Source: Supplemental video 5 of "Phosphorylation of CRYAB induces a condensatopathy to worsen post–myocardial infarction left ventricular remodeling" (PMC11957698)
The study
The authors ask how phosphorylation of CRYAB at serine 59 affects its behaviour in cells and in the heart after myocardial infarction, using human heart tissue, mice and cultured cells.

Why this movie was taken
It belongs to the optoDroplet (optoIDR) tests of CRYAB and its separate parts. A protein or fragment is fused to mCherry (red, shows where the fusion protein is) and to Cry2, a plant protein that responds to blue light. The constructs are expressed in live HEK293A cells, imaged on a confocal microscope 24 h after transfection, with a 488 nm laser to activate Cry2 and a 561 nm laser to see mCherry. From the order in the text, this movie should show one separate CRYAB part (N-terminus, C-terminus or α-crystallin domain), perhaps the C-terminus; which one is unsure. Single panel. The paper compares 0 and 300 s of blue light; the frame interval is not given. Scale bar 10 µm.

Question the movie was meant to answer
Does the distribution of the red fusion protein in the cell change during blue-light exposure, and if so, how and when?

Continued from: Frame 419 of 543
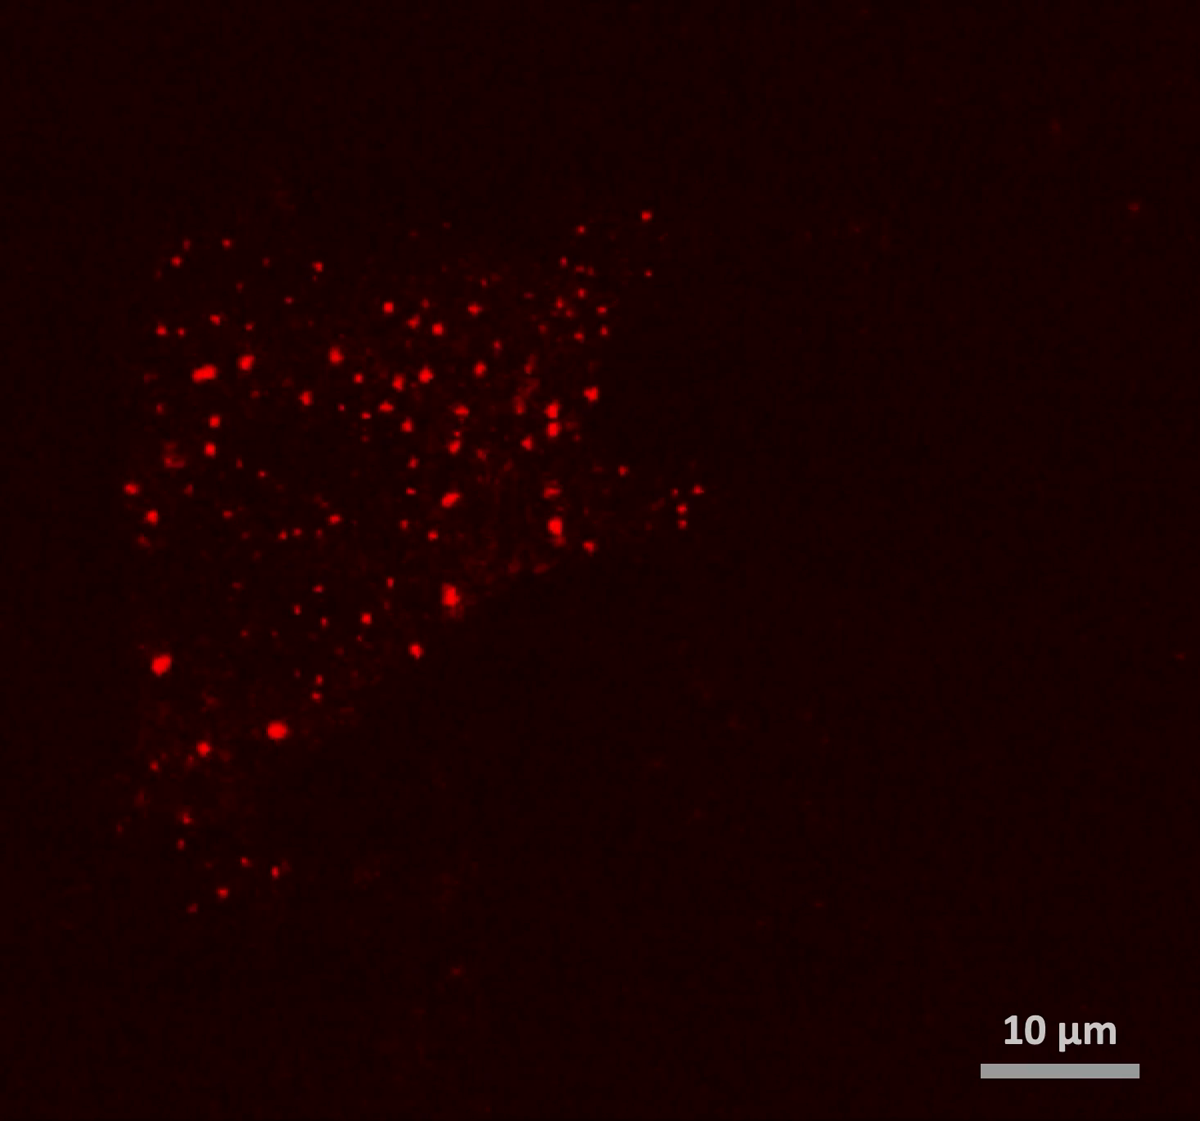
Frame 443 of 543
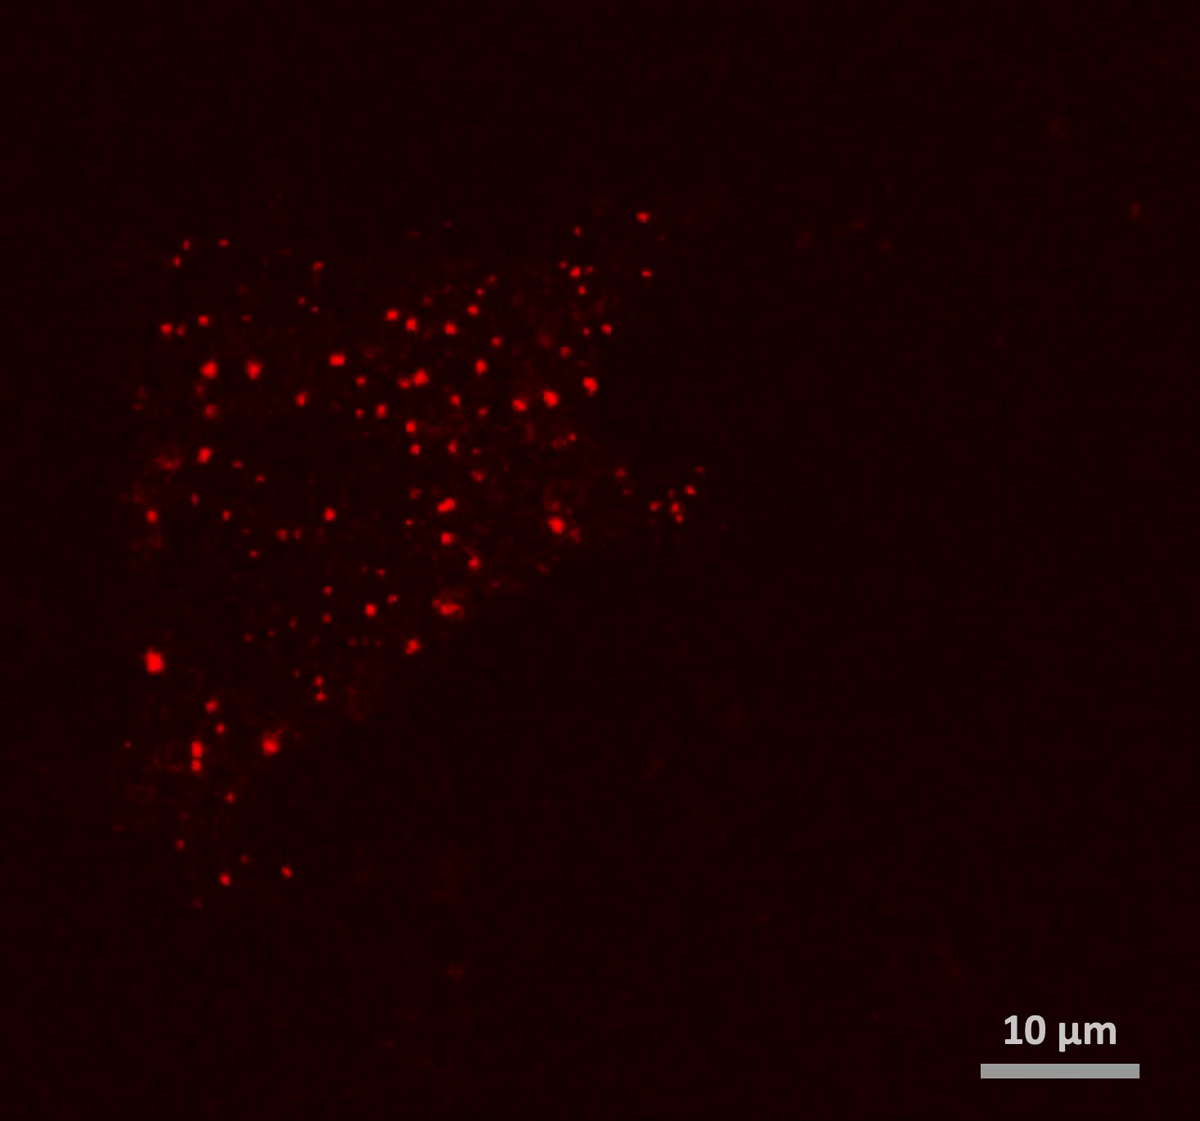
The cell keeps shuffling its CRYAB assemblies with little new condensation: puncta stay numerous, but mCherry between them takes a further small step down, to about half its level before clustering, so some recruitment probably continues. The elongated body across the nucleus from the short projection resolves into a bright body with a small satellite by frame 427, then by 435 into one nearly round spot about 1 µm across, which is still round at 443. A faint blur appears at 435 just where the satellite had been, so the satellite more likely left the plane than fused. Above the nucleus, another pair closes from about 1.7 to 1.1 µm but stays separate, so close approach alone still does not ensure merging.

Large edge bodies mostly report movement in depth. The one at the margin opposite the short projection blurs by 435 and is bright again at 443. The body toward the lower extension that I tentatively credited with absorbing its satellite blurs by 427 and only partly recovers, so its size and roundness were weak evidence for absorption. Similarly, the large body at the margin between the nucleus and the projection blurs into a patch at 443, which need not mean dissolution.

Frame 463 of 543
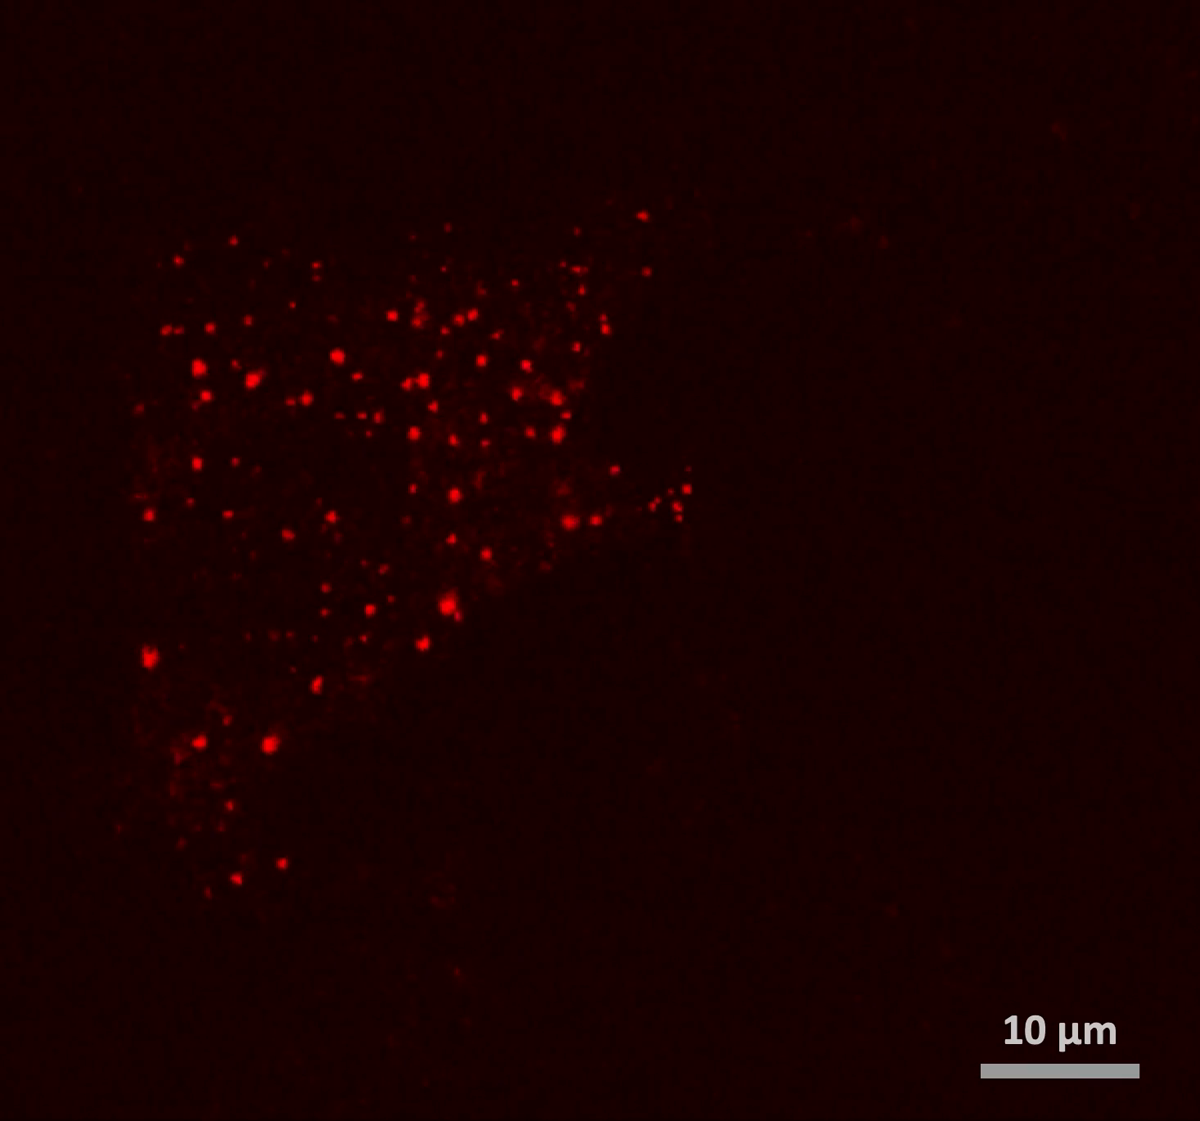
The cell continues to rearrange a largely fixed set of CRYAB assemblies, and its contacts end in different ways. Along the margin toward the lower extension, two small puncta about 0.9 µm apart stay paired until frame 460, then give way at 463 to one slightly elongated body. Merging fits, and the shape suggests incomplete relaxation, but one scan cannot exclude rotation or overlap in depth. An elongated body in the cytoplasm beside the nucleus also looks rounder by 463.

In contrast, a compound body at the base of the short projection resolves into two puncta about 1.7 µm apart, so its parts probably adhered loosely or only overlapped. Another pair above the nucleus stays about 1 µm apart throughout, perhaps held by tethers or separated in depth.

A diffuse margin body becomes compact and bright again by frame 456, again favouring axial movement over dissolution. mCherry between puncta hardly changes, so little further recruitment is evident.

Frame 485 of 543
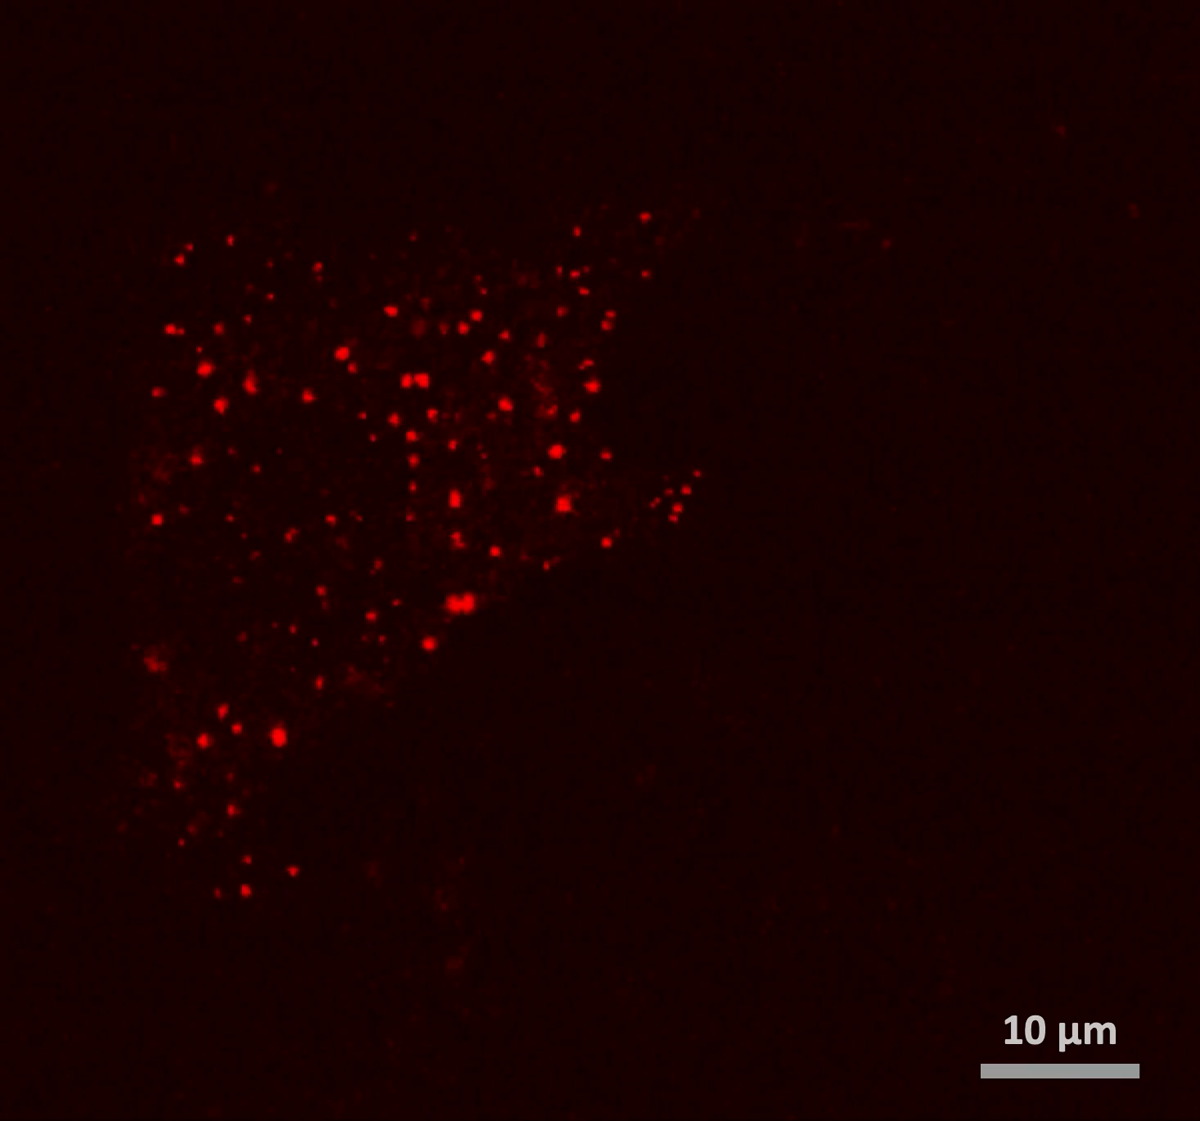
The cell keeps rearranging existing CRYAB assemblies, and several contacts now look more like reversible adhesion than fusion. The two puncta at the base of the short projection close from about 1.7 to 1 µm by frames 470 to 474, then separate to roughly 3.5 µm by 485 without merging. If they touched at all, Cry2 or fragment bridging did not hold them; passing at different depths is the alternative.

The large body at the margin between the nucleus and the short projection looks compact at frame 474, lobed at 478, and by 485 shows two similar lobes about 0.9 µm apart. A second assembly may have docked, or a cluster that never fused may have turned to show its parts.

The pair above the nucleus remains two bodies about 1 µm apart, suggesting a tether or slow relaxation. The merger I suggested near the lower extension is now doubtful, because its product is smaller and dimmer. mCherry between puncta changes little, and blurring of the body at the margin opposite the projection again fits axial movement.

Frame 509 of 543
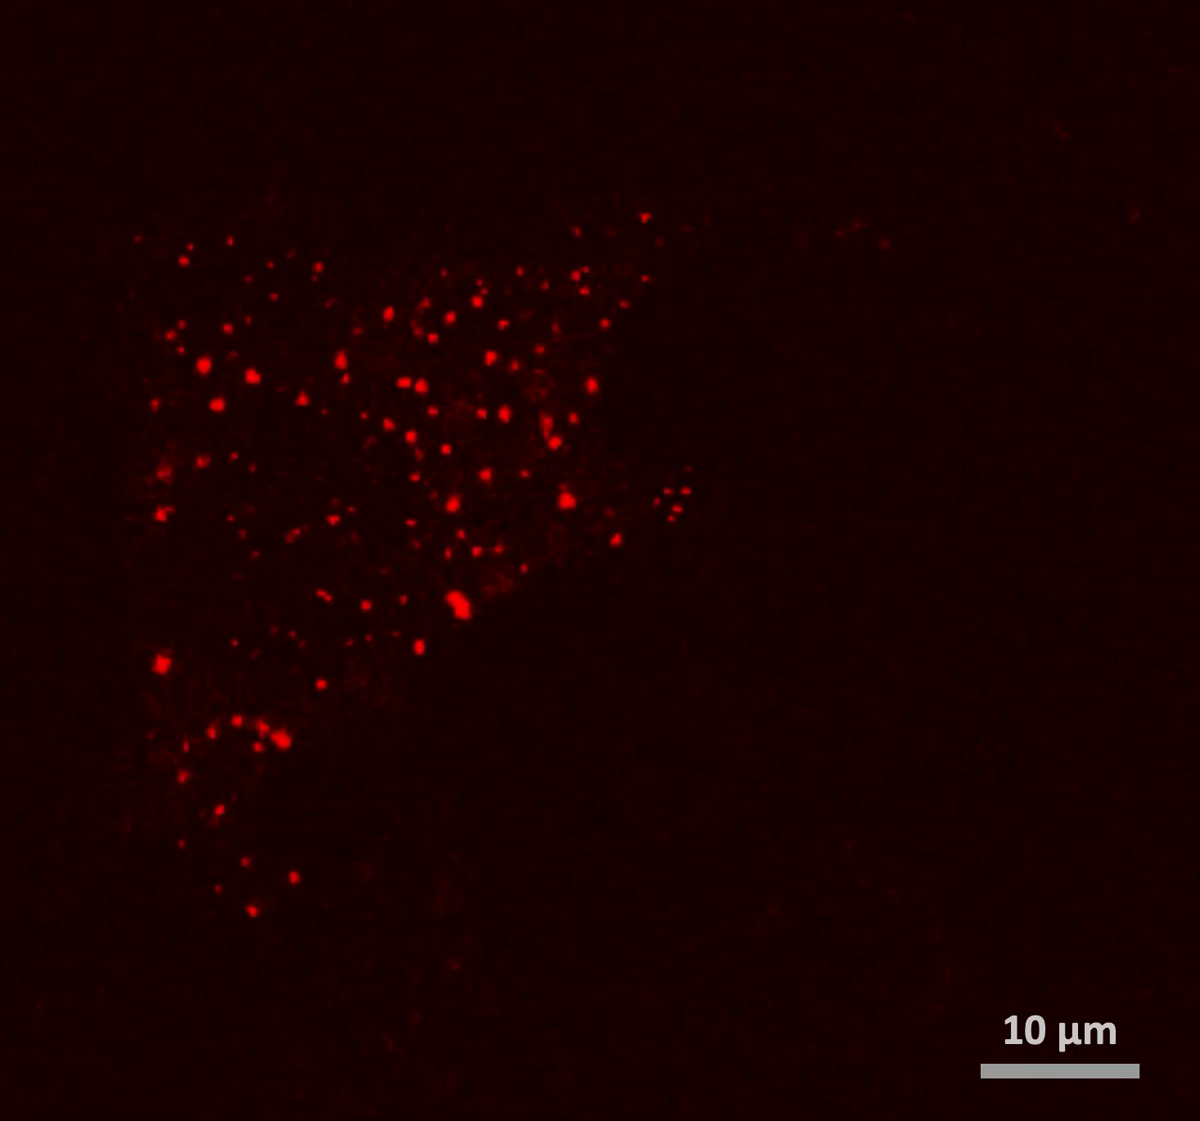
The cell keeps its CRYAB assemblies in contact without quickly fusing them, most clearly in the large body at the margin between the nucleus and the short projection. Its two lobes part slightly, from about 0.9 to 1.2 µm, and swing around each other by frame 501, then press together at 509 into one elongated, still lobed body about 2 µm long. Turning as a pair favours adhesion between two assemblies, probably through Cry2 or fragment contacts. Fusion may be starting, but one scan cannot exclude overlap in depth.

The pair above the nucleus also remains separate, about 1 µm apart. Near the lower extension, several puncta come to lie in a short arc leading to the large body there by 509. An organelle or cytoskeletal boundary may confine them, though neither is labelled.

The body at the margin opposite the projection returns to brightness by 493 and stays compact, again arguing against dissolution. Dispersed mCherry changes little, so rearrangement still outweighs recruitment.

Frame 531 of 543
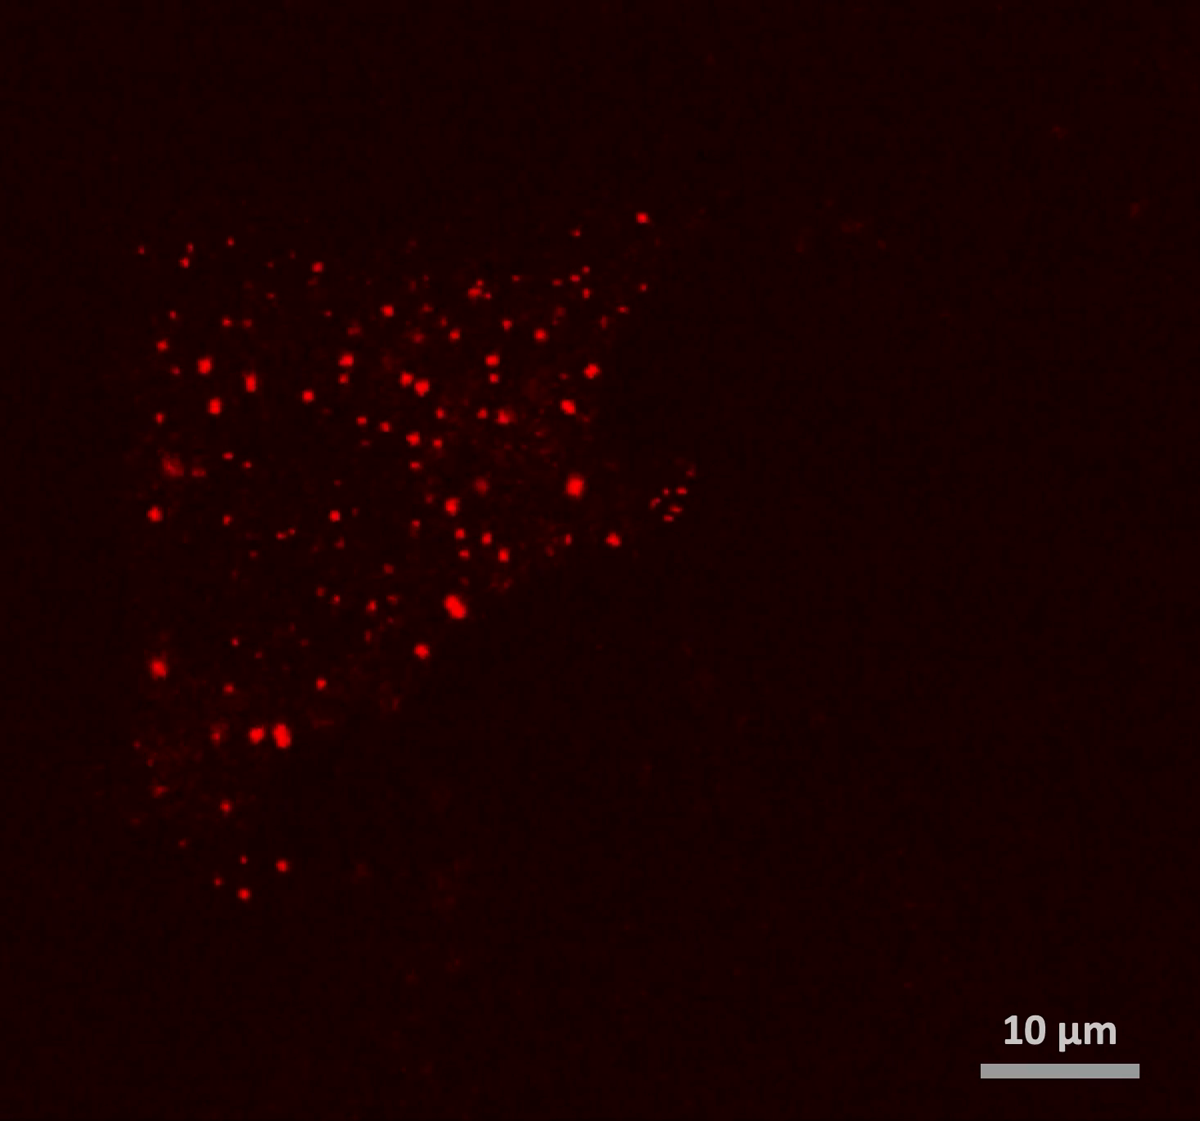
The cell is still bringing existing CRYAB assemblies together, and its large body at the margin between the nucleus and the short projection may be fusing slowly and incompletely. The two lobes turn side by side by frame 516, draw into a shorter, plumper body by 524, then look more oblong again at 531, about 1.7 µm long and down from about 2 µm. Staying joined through these turns favours adhesion over chance overlap. The return to a longer outline shows that rotation or tilt changes the apparent shape, so relaxation is not secure.

Near the lower extension, the arc of puncta gives way to three bodies in a row by frame 516. By 531, a large elongated body lies about 1.6 µm from a compact neighbour, and the third has dimmed. Several small puncta probably merged or left the plane; the quick loss of the arc weakens my suggestion that a fixed boundary held them.

The pair above the nucleus remains separate at about 1.1 µm, so adhesion or proximity does not guarantee fusion. Dispersed mCherry hardly changes, so the readily recruited pool now appears largely used up or balanced by protein leaving the assemblies.

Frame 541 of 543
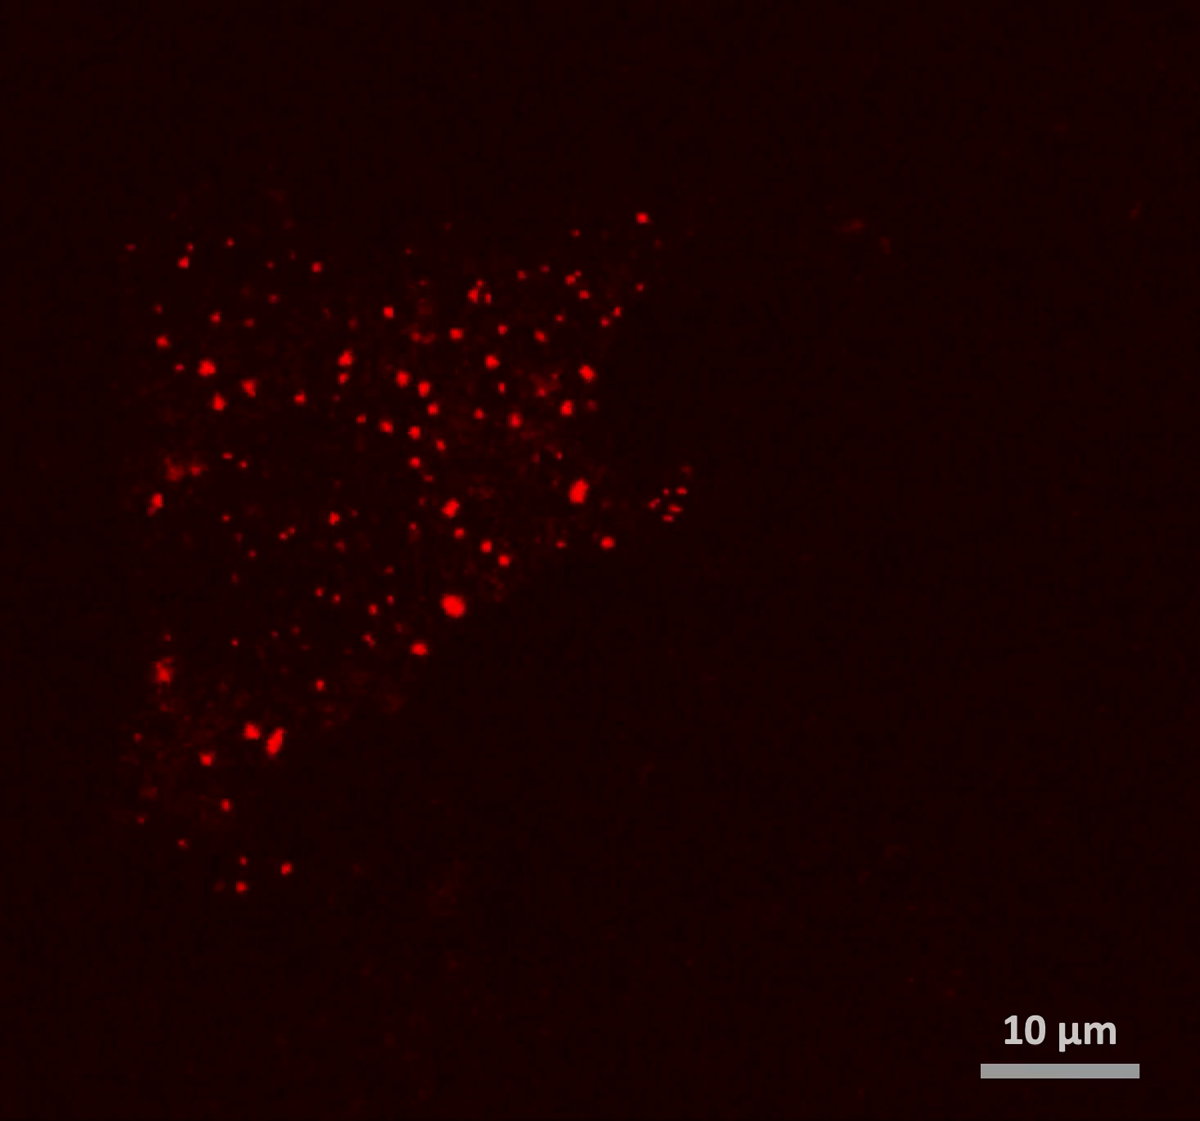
The cell ends the exposure with most of its visible CRYAB fragment held in assemblies. Dispersed mCherry has settled at about half its level before clustering, and about 100 bright puncta remain. The large body at the margin between the nucleus and the short projection is again plumper, about 1.6 by 1.25 µm. It had much the same outline at frame 524 before looking oblong at 531, so turning or tilting explains the change as well as completed fusion does; it is safest to say the two lobes have stayed joined and are no longer resolved.

Other assemblies do not relax. The large body near the lower extension turns and looks more elongated, with its neighbour still about 1.6 µm away. A close pair above the nucleus opens from about 1.1 to 1.5 µm, so a firm tether is less likely.

Across the movie, then, the fragment moved from dispersed to clustered after a lag, with contacts that mostly look adhesive or slow to relax. Without a Cry2-only control or photobleaching recovery here, neither the fragment's own contribution nor true liquidity is established.

